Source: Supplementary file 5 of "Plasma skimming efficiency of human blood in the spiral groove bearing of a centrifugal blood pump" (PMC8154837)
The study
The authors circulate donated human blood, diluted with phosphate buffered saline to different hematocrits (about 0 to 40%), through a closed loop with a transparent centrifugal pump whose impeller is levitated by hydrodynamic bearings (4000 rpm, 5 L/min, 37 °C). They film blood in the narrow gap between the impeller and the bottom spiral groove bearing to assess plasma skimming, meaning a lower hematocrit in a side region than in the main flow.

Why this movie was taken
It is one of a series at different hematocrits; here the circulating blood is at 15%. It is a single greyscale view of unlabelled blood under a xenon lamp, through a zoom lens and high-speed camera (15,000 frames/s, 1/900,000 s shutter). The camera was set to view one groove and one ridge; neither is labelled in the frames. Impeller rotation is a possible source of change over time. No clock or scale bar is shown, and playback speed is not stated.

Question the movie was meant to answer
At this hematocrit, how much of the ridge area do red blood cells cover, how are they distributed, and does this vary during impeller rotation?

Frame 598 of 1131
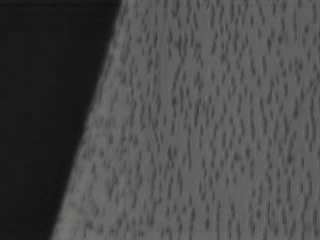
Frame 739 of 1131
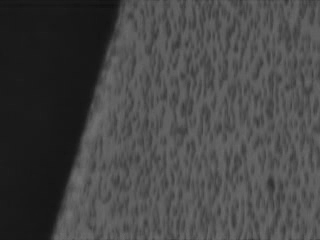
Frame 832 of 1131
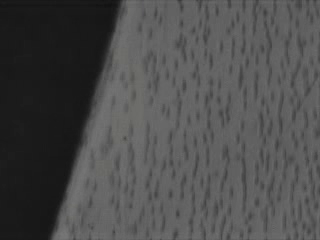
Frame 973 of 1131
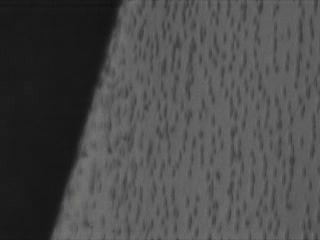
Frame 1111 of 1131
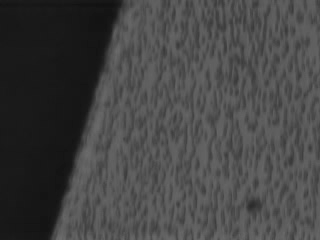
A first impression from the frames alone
Clearing and refilling may be one plasma slug crossing the oblique groove edge and travelling over the ridge. At 832-838 red cells are scarce beside the groove and remain farther in. One turn earlier, slightly later in the cycle (484), cells are back beside the groove while the inner ridge is still nearly clear. By the stage of frame 871 the ridge is full. The clear zone at 457 and 838 runs roughly parallel to the groove edge. The cells align with the flow but the edge slants across it, so a streamline may cross directly from groove to ridge. One plasma slug, with cells following through the same edge, would explain why notes 7 and 8 seemed to disagree about groove-side entry. It would favour switched cell entry over uniform film thinning. Flow direction is not stated, so this is inference.

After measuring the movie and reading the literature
Plasma gaps are carried over the bearing ridge
In a levitated blood pump, 104 of 105 changes between cell-poor and cell-rich blood on the observed bearing ridge (four movies, 10-25% hematocrit) began at the groove edge and spread across the ridge at about the speed of the flowing cells, in a pattern that repeats with each impeller turn.

First, what could not be shown. Impeller speed and gap by rotor angle cannot be read from these movies, so the cause of the switching is untested, and at 30-35% hematocrit the result is not recovered.

The first reader proposed that the clearing at frames 832-871 is plasma crossing the oblique groove edge, not a simultaneous loss over the ridge. Its refuting tests were simultaneity, or flow from ridge to groove. Neither occurred. Cells leave the groove margin first and the far ridge last, and return in the same order, in three of three turns. Every large front in this movie behaves so, 24 of 24; with the 10, 20 and 25% movies the count is 104 of 105. At 30% it is 16 of 21, and at 35%, where cells fill the view, 17 of 33 with 8 the other way. The delay does not depend on mask threshold.

Flow direction can be measured. Matching cell patterns between consecutive camera frames gives downward motion of about 124 px per frame, which here means from groove to ridge. Cover travels down single columns at 121-131 px per frame, so the fronts are carried blood.

The simple slug needs correcting. The fronts are not parallel to the edge: the point of entry sweeps along it at more than twice cell speed (266-425 px per frame in nine turns at 10-20%, higher and less certain at 25%). In shear flow twice cell speed is the expected impeller speed, so entry looks swept by the rotor. The pattern repeats each turn (correlation 0.95-0.99), and six cycles per turn is its largest component in four of six movies; the impeller has six vanes. Rotor-swept entry plus transport fits that component best in 12 of 12 turns at 10-25%, but in 1 of 6 at 30-35%, and the once-per-turn component slightly favours simultaneous edge entry.

Near the edge, crossing speed differs by about a tenth between low and high cover, while cover differs three- to elevenfold (only nine dense pairs at 15%). This suggests that the cell content of the entering fluid changes, not its direction. Vane pressure, rotor tilt and an uneven rotor face remain open.

The source paper plots occupancy against rotor phase (Fig. 3) and averages it, without distance, lag or speed. Jiang and Hijikata state that shear flow carries cells from groove to ridge, so transport is expected; the travelling, rotor-locked front was not found in what I read.

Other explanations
1. Uniform gap thinning, simultaneous loss: predicts zero lag; 1 of 105 fronts at 10-25% had it. Probability 0.03.
2. Rotor-fixed gap wave on the ridge, no transport: worse than swept entry plus transport in 12 of 12 turns. Probability 0.05.
3. Gap, tilt or uneven rotor face gating entry AT the edge, cells then carried: not excluded; needs gap measured by rotor angle. Probability 0.3.
4. Edge entry switched at once along the whole visible edge, then carried (nearest the first reader's slug): loses in 12 of 12 turns for the six-per-turn part but is slightly better for the once-per-turn part. Probability 0.1 for the main fronts; it may describe the slow part.
5. A slug drifting along the groove with the fluid: needs edge speed near 124 px/frame; all 12 turns at 10-25% gave at least 266. Groove blood is black here, so not seen. Probability 0.08.
6. Flow reversal or a large change in crossing speed: near the edge, median crossing speed was 33.5 at low cover (0.15, n = 114 pairs) and 36.7 at high cover (0.48, n = 9) at 15%; 35.9 (0.03, n = 104) and 32.1 (0.32, n = 55) at 10%. Speed changes about a tenth, in opposite senses. Weak at 15% because dense frames rarely match. Probability 0.04.
7. Mask, lighting or video artefact: threshold-independent, cell matching agrees, and the same code does not give a consistent groove-first result at 35%. Raw background brightness is contaminated by cells and is no control. Probability 0.02.

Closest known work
Nearest opened besides the source: PMC11345322 (Jiang and Hijikata, 2023; opening part and keyword passages read). Same: shear-driven flow is said to carry red cells from groove to ridge across a slanted edge, and flow direction is visualised. Differs: porcine blood, another pump, direction averaged; scatter of angle within one turn is treated as measurement inaccuracy. Left as new: the groove-first travelling front, its agreement with cell speed, and the six-per-turn, rotor-locked entry.
PMC8154837 (source, opened): same data; gives Q versus rotor phase, no spatial front or mechanism.
PMC6589295 (listing only, not opened): pulsatile flow and bearing force, not cells.
Source ref. 17 (2016, bovine blood) and Jiang's ref. 16 did not appear in the searches and were not read, so priority is not certain.

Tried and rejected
Impeller surface speed from background brightness: failed, lag near zero. First and second rotor harmonics: noisy, inconsistent between movies, and not favouring one model. Sideways cell drift as the cause: it beats at six per turn at 15% (amplitude 1.55 px, F = 116) but with a different phase relation to cover at 10%. Fronts exactly parallel to the groove edge: b/a is 0.57 against 0.30 for the edge. Extending the claim to 30 and 35%: failed. Claim of six-per-turn dominance in every movie: narrowed to 4 of 6.

